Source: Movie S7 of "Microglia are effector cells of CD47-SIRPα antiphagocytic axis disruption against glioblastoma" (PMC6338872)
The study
The authors graft human T387 glioblastoma cells into the brains of immunodeficient reporter mice (NSG-Ccr2-RFP/wt Cx3cr1-GFP/wt), treat them with an antibody against CD47 or with a control, and study the resident microglia and the incoming macrophages.

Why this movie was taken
It is one of a pair, control and treated, used to measure microglial processes. The supplement lists this one as the untreated mouse; the main text numbers the pair differently, so the treatment is not fully certain. It is an Imaris filament-tracking reconstruction of intravital two-photon imaging through a cranial window. Green: microglia (GFP), with traced filaments; blue: tumour cells (EBFP2). Short rainbow lines appear to be tracks coloured by time (colour bar, lower right). The cyan spheres are not explained. Scale bar 100 µm. The clock runs from 0:00:00 to 0:01:04 over 65 frames, apparently 1 s per frame; this may be a software default, as the methods give time-lapses of up to 90 min.

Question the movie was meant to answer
What shape do microglial processes have in and around the tumour, and how do they move over time?

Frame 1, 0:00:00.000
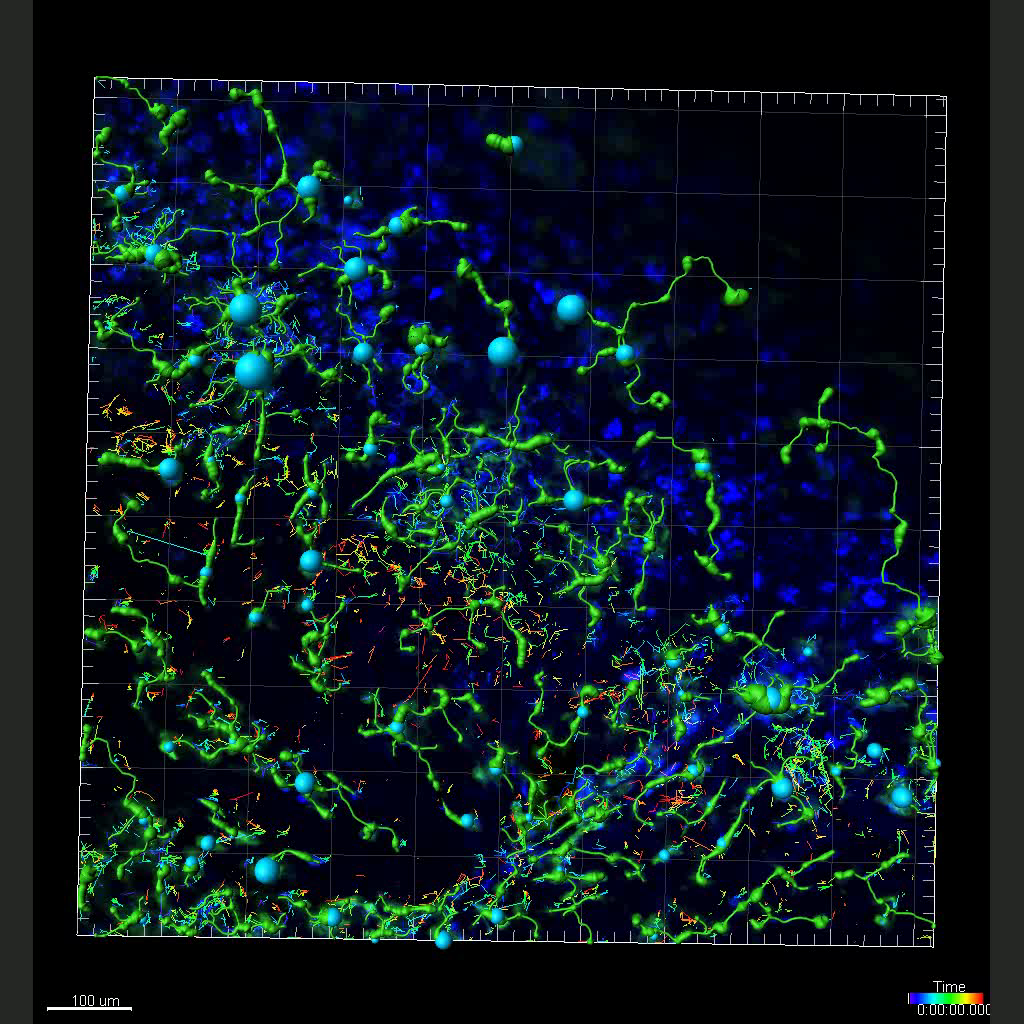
Microglia, the brain's resident macrophages, meet a human glioblastoma graft here, seen as Cx3cr1-driven GFP and tumour EBFP2. In healthy brain, microglia hold their somata nearly still while actin-driven processes extend and retract, sampling neighbours and converging on signals such as ATP. In a mouse glioma, myeloid cells were amoeboid in the core and had larger bodies and thick branches at the periphery (PMC9798303). CD47 on tumour cells engages SIRPα on phagocytes and restrains engulfment; the experiment asks whether blocking it changes how microglia behave. This mouse is probably the untreated one.

At the start, tumour cells are brightest in a broad band across the field. They thin out toward tumour-poor tissue on one side, and dim and blur toward the far corner of the graft on the other, probably because that part lies out of focus. Microglia lie sparsely among the tumour cells, modelled with few, long branches or stubby bodies, and more densely along the margin and beyond it, where some form bushy clusters. Shape therefore already differs with location, although weak GFP deep in the tumour could also lose fine branches. Some traces run for hundreds of micrometres, too far for one microglia, so the software has probably joined neighbours; the spheres may be its starting points for each trace.

Short tracks crowd around the clusters and the tumour-poor tissue, suggesting local process movement. They already carry late time codes, so they summarise the recording; motion itself is not yet shown.

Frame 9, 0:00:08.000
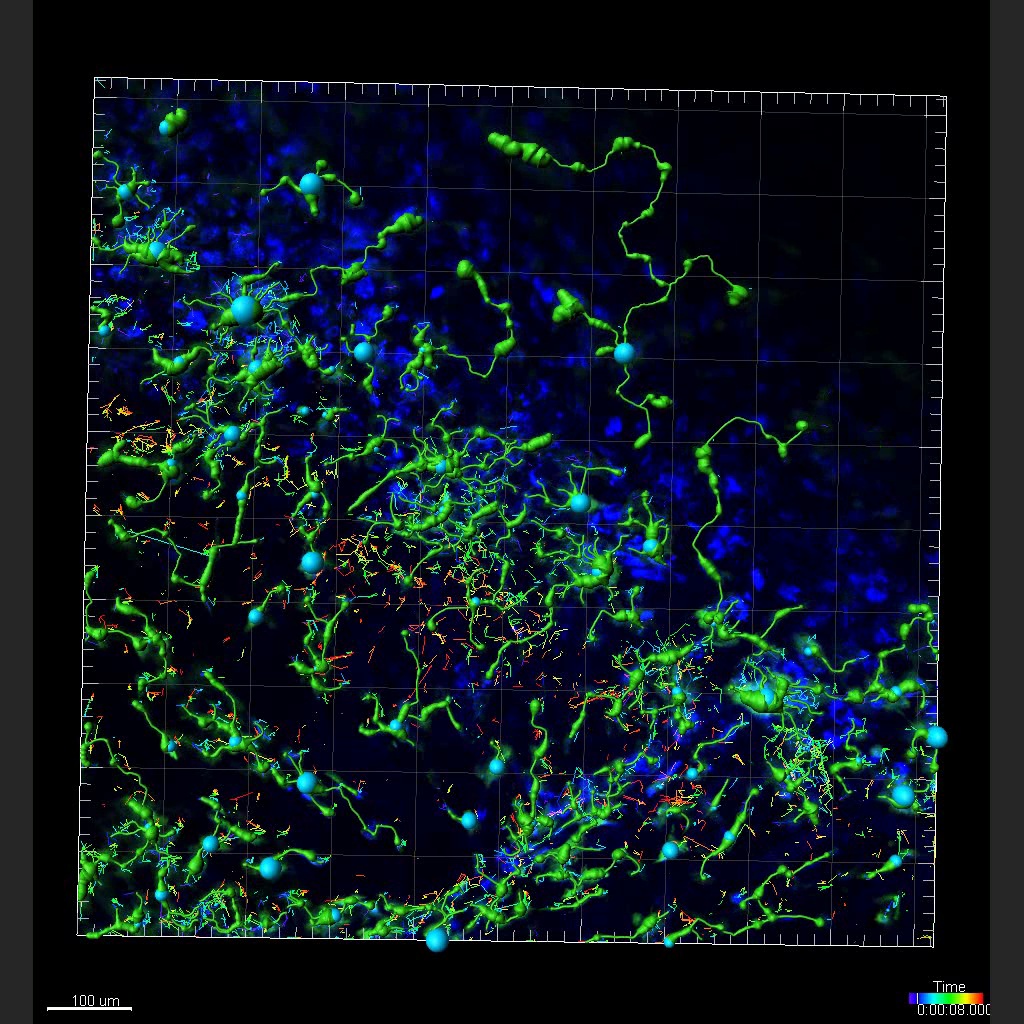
The microglia and tumour cells essentially hold their places over this interval. EBFP2-positive tumour cells keep the same arrangement, and the GFP bodies and bushy clusters along the margin stay put, as expected of resident microglia whose somata are nearly stationary while they survey.

The striking changes inside the tumour are not cell growth. One stubby microglial body there seems to gain an arm of hundreds of micrometres, but the software links it first to a neighbour on one side, then to another on the opposite side, and back again. In other brain imaging, processes advance only a few micrometres per minute, so even a 90-minute recording leaves far too little time per frame. When that body joins a larger tree it loses its sphere, which supports the idea that spheres mark trace origins.

Finer branches at the margin also differ between frames. Some may be genuine extension and retraction, probably actin-driven, but retracing obscures it, so no net approach to or retreat from the tumour can be read yet.

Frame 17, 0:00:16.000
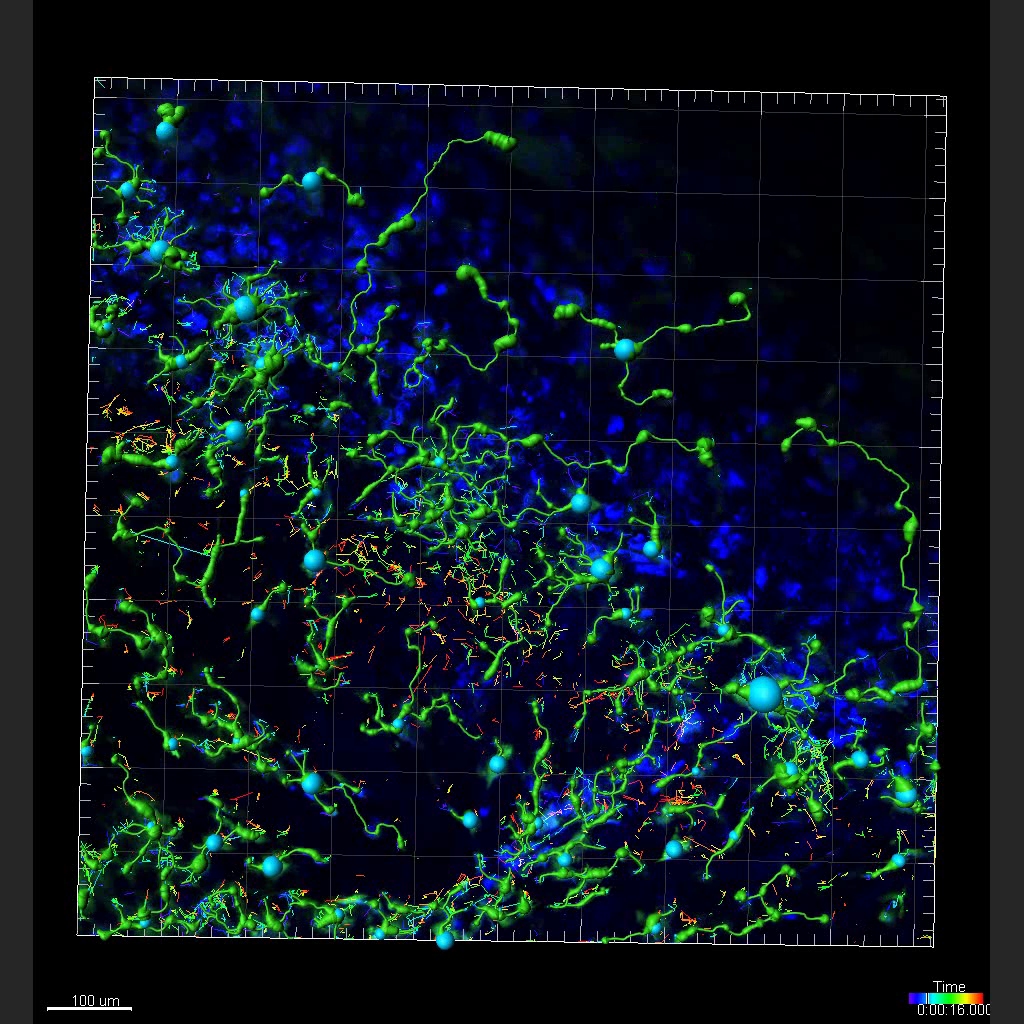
The microglia again hold their territories: somata and bushy arbors along the tumour margin stay in place, and the EBFP2 tumour cells keep their arrangement. No migration into the graft or toward its edge is visible. Deep in the graft, traced microglia drop out and partly return around 0:10 to 0:14 as EBFP2 in the same tissue dips by about a tenth and recovers. Both cell types fading together point to a passing change of focus or signal rather than a microglial response.

One compact microglial body within the tumour shows the linking errors best. Its trace first runs to a margin microglia, then jumps to two different neighbours on the central-cluster side, while the body barely moves. Another long trace along the field edge comes and goes. Several tumour microglia are therefore probably separate, stubby cells with few detectable processes, and path lengths there overstate their reach.

At the margin, the large sphere over one thick microglia returns. It was present until just before 0:08, missing at that point, and then regrows over several frames. The surroundings look little changed, so this on-and-off behaviour fits a revised trace origin or diameter estimate better than soma rounding. Fine branches around it persist, consistent with local surveillance rather than retraction of the whole arbor.

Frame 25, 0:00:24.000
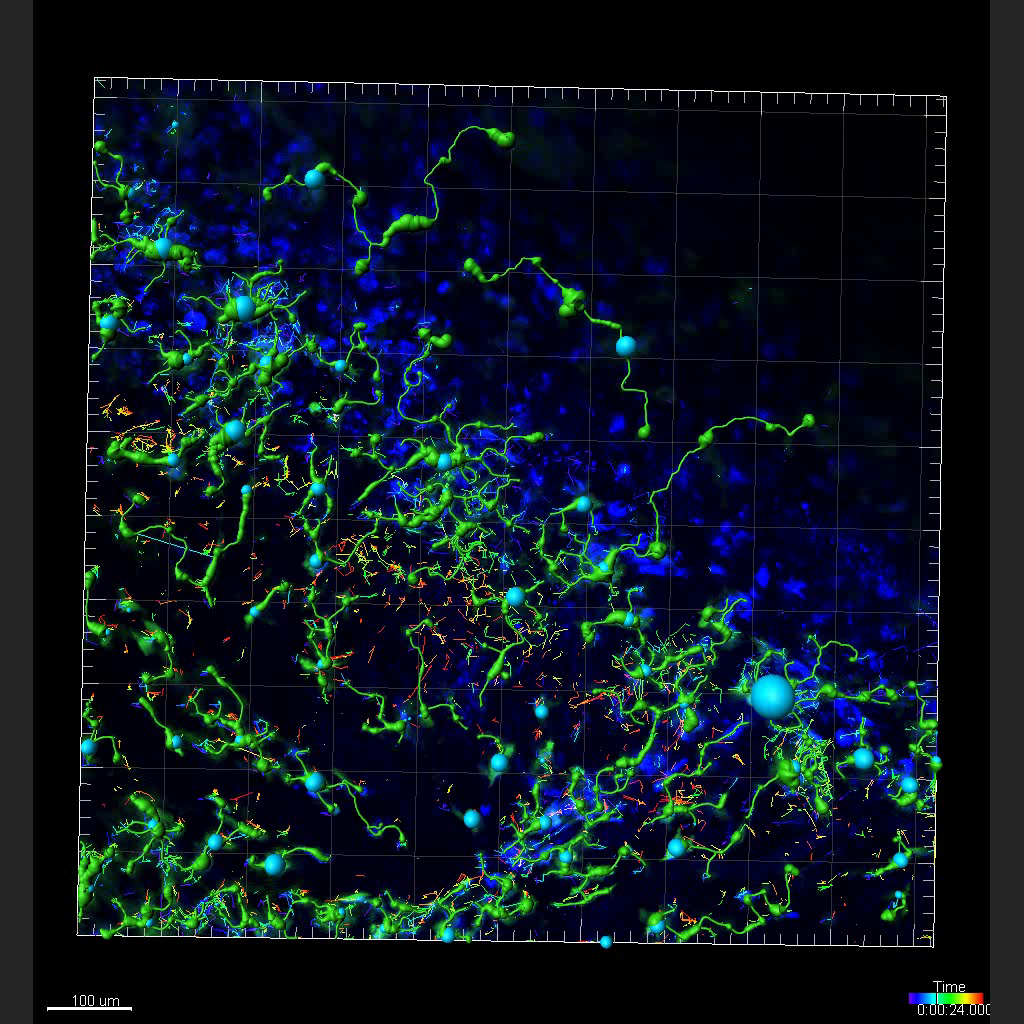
The microglia stay in fixed positions, with no visible migration toward or away from the graft. Somata and bushy margin arbors stay where they were apart from a slight shift shared across the field, which fits tissue drift.

Detection deep in the graft changes more than the cells do. Between about 0:17 and 0:21 the tumour microglia there are traced more fully, including bodies and long arms that had been missing, and by 0:24 the traced area has fallen to about a third of that peak. EBFP2 in the same tissue brightens and then dims as well. Tumour cells and microglia rising and falling together suggest that this tissue moves through focus, and the recovery argues against simple bleaching.

Meanwhile microglia with few branches are linked and unlinked repeatedly while their bodies remain in place. One swaps a connection along the field edge for one to a margin microglia, in line with separate cells being joined by the software. Another loses its trace late in the interval, but faint GFP persists at its site, so it probably fell below detection rather than dying or being cleared.

The sphere on the thick margin microglia has grown to roughly 50 µm across, several times a typical microglial soma, so it cannot outline one cell body. Branches around that cell persist. Their tips vary between frames, and surveillance is plausible, but no directed extension toward tumour cells can be resolved.

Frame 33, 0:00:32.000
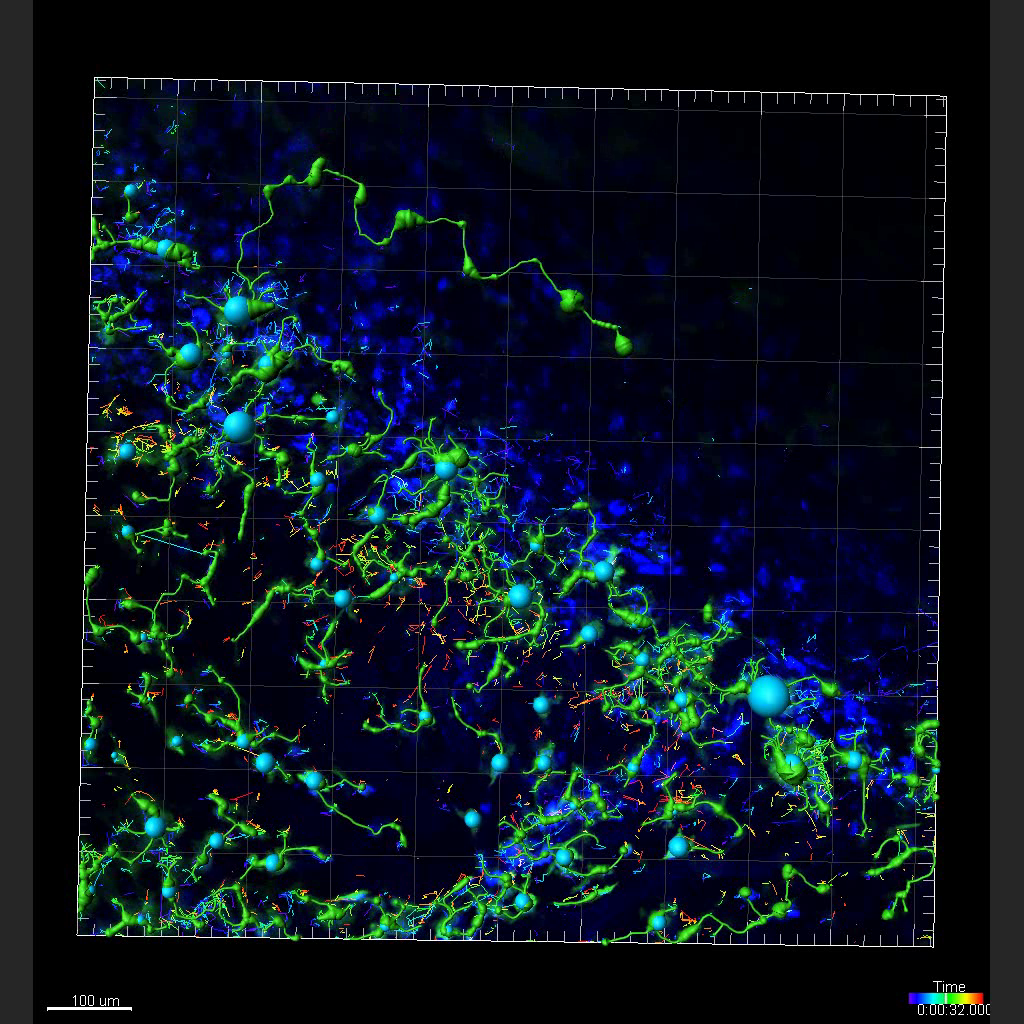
The microglia inside the graft still show no migration, but the graft itself fades from view. EBFP2 in its deep part drops sharply in this interval, while tumour cells nearer the tumour-poor tissue become more widely visible, and the remaining tumour cells keep their arrangement. Fading on one side with a gain on the other fits a tilting or drifting focal plane better than bleaching or tumour-cell loss. Two outlying tumour microglia lose their traces, one after the other, as this happens. Falling GFP detection is likelier than death or engulfment, neither of which is visible.

The compact microglia that remain hold their places, yet the software strings several of them into one chain spanning more than 400 µm and ending on a bushy margin microglia. It assembles stepwise and briefly detours before returning to its former route, so it cannot be a growing process or a real cellular network.

At the margin, the thick, densely branched microglia beside the largest sphere gains a sphere of its own, which suggests it is a separate cell previously merged with neighbours. Its bushy arbor persists, so no wholesale retraction is evident. Where a long trace disappears between the two clusters, short tracks remain along its former path. Some tracks may therefore record shifting trace points, weakening my opening reading of them as process movement.

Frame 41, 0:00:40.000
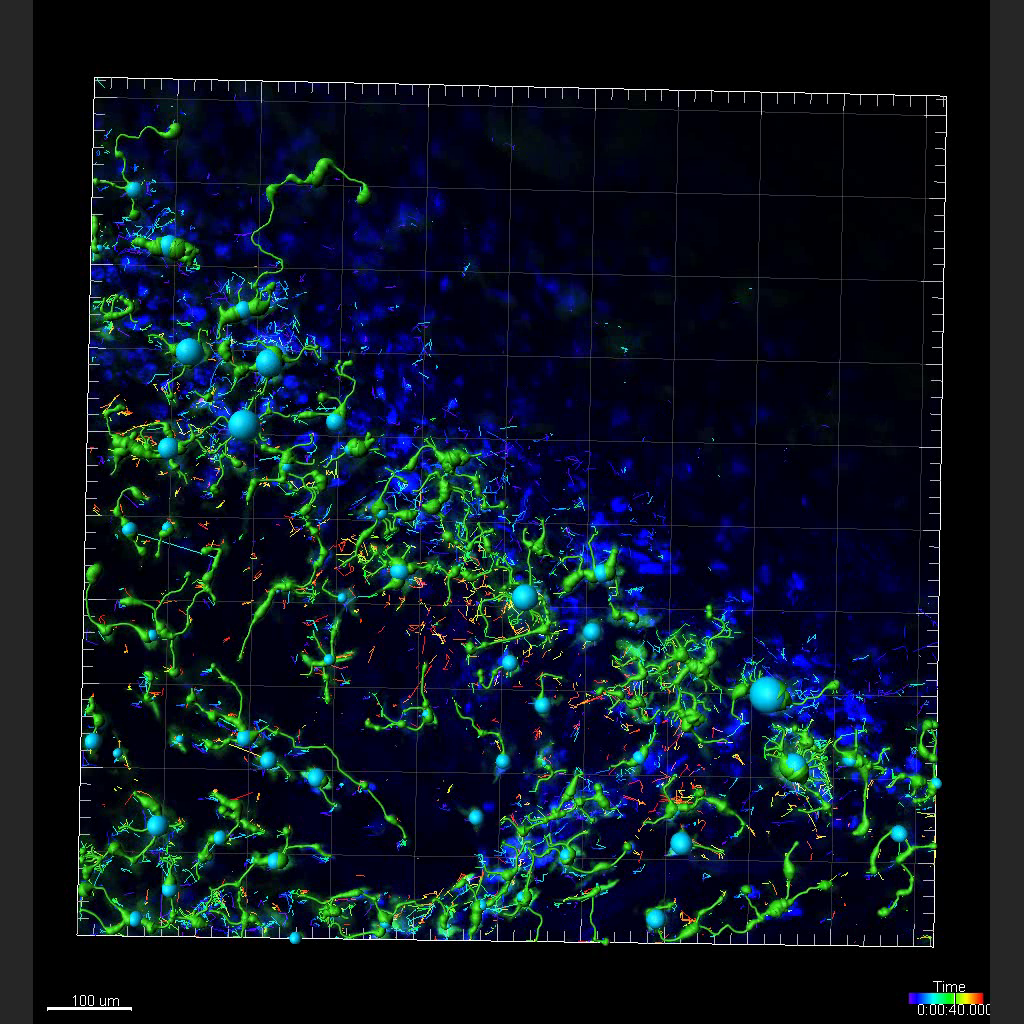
The microglia in the graft stay in place, but detection of them drops. The chain through the tumour swings around several detours and back, then breaks at about 0:38. Its first two bodies stay joined to the margin, while the body at its far end is linked for one frame to the central cluster and then lost. A process could not switch target over that distance in a frame, so this is another linking error. EBFP2 in the deep graft, already dim, holds nearly level meanwhile, and faint GFP remains at the far body's site, so these cells have probably slipped below the tracing threshold; nothing shows them dying, leaving or being engulfed. Short tracks exposed where two chain nodes stood suggest that at least some tracks follow shifting trace points rather than moving processes.

Near the field corner, another tumour microglia gains an arm of about 100 µm. It ends where short tracks already lay, so it more likely links to a neighbour than marks real outgrowth.

At the margin, one large sphere vanishes and returns while others resize, yet the thick cells and bushy arbors persist. This reversibility again argues against soma swelling. Local surveillance remains plausible, but no net extension toward tumour cells is resolved.

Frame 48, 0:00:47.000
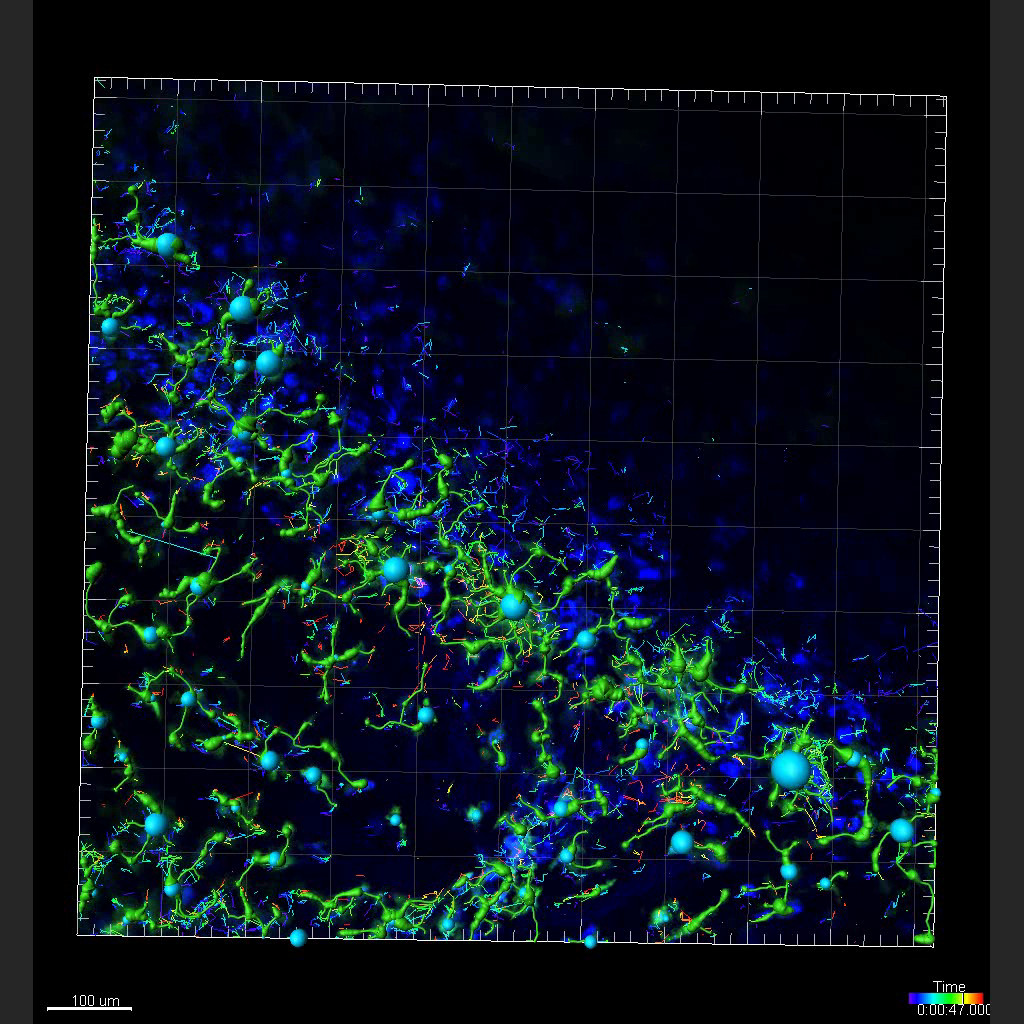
Microglia go on disappearing from the tumour side while GFP strengthens on the tumour-poor side of the margin. The outermost tumour microglia lose their remaining traces, including a long arm that first shortens abruptly and then vanishes. EBFP2 moves the same way: it fades in the graft and on the tumour-facing margin but rises somewhat on the tumour-poor side. Bleaching would not brighten one side, and selective loss of microglia would not take tumour signal with it, so a shift in the focal plane explains this best.

The clearest change is at the margin, where the thick microglia under the largest sphere disappears as a modelled cell. Its sphere goes first, exposing a broad body linked to the neighbouring bushy cluster; the body then shrinks and is gone within a few frames, leaving mainly short tracks. Its persistence in my last note was therefore temporary. Real rounding or departure cannot be excluded, but no migrating body or engulfment is visible.

Its densely branched neighbour gains a much larger sphere yet keeps its arbor, so the sphere again does not report swelling. No directed process extension toward tumour cells is resolved.

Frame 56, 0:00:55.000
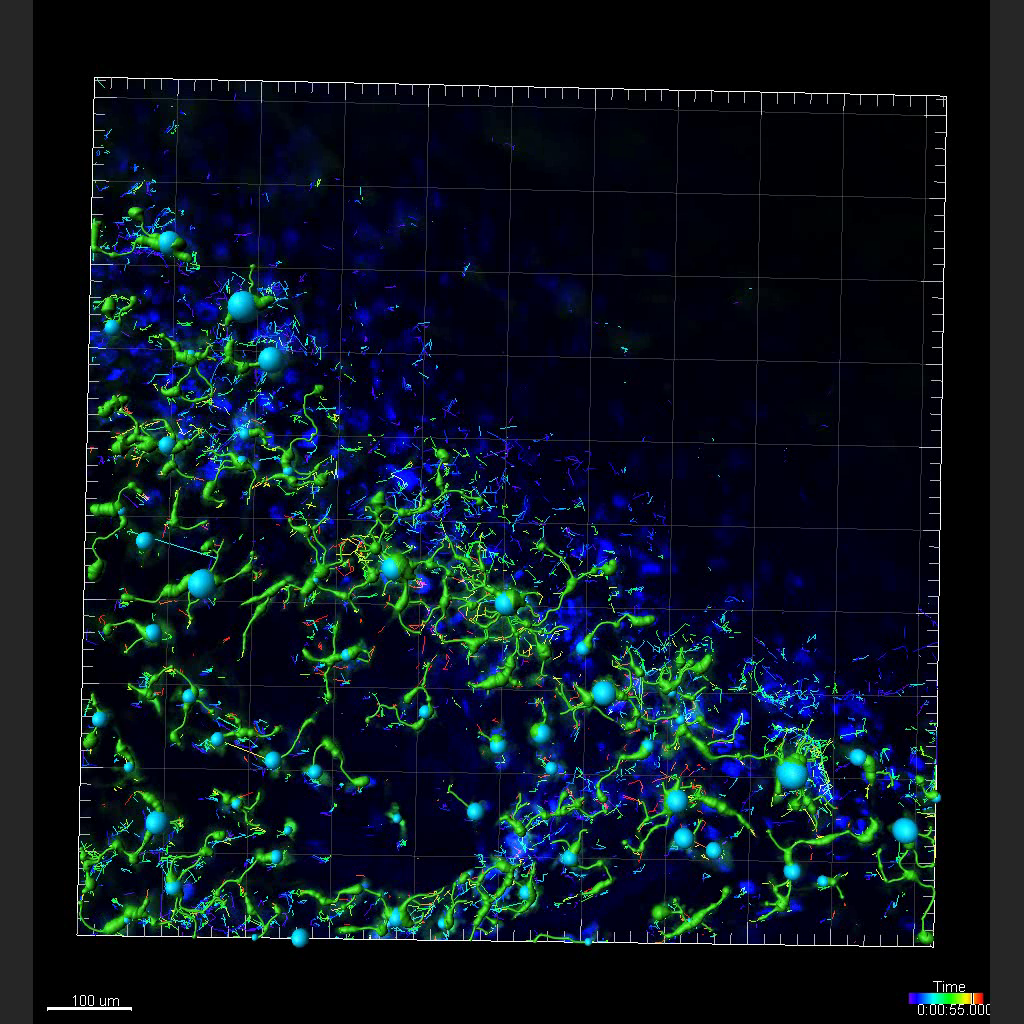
The microglia still hold their positions, but the tracing now divides them into more apparent cells. Just on the tumour-poor side of the central cluster, a branched chain is replaced by isolated bodies with little or no arbor, at the sites it occupied. Along the margin, one side of a bushy cluster gains its own sphere, and a long arm joining two neighbours near the field edge is lost. Because the new units appear in place within a few frames, they are probably neighbours that were previously merged, not dividing microglia or arriving macrophages.

EBFP2 stays almost level through this interval, in the graft and on the tumour-poor side alike, so the view is steadier than before and this breakup is mainly a matter of tracing. Sudden arbor retraction is unlikely, though real trimming of fine branches cannot be excluded.

Beyond the margin, one small microglia shows a curved process of about 40 µm, but it fades and returns, so it is not clear outgrowth. The largest sphere flickers and ends smaller while much of that cell's arbor remains. No net reach toward tumour cells is resolved.

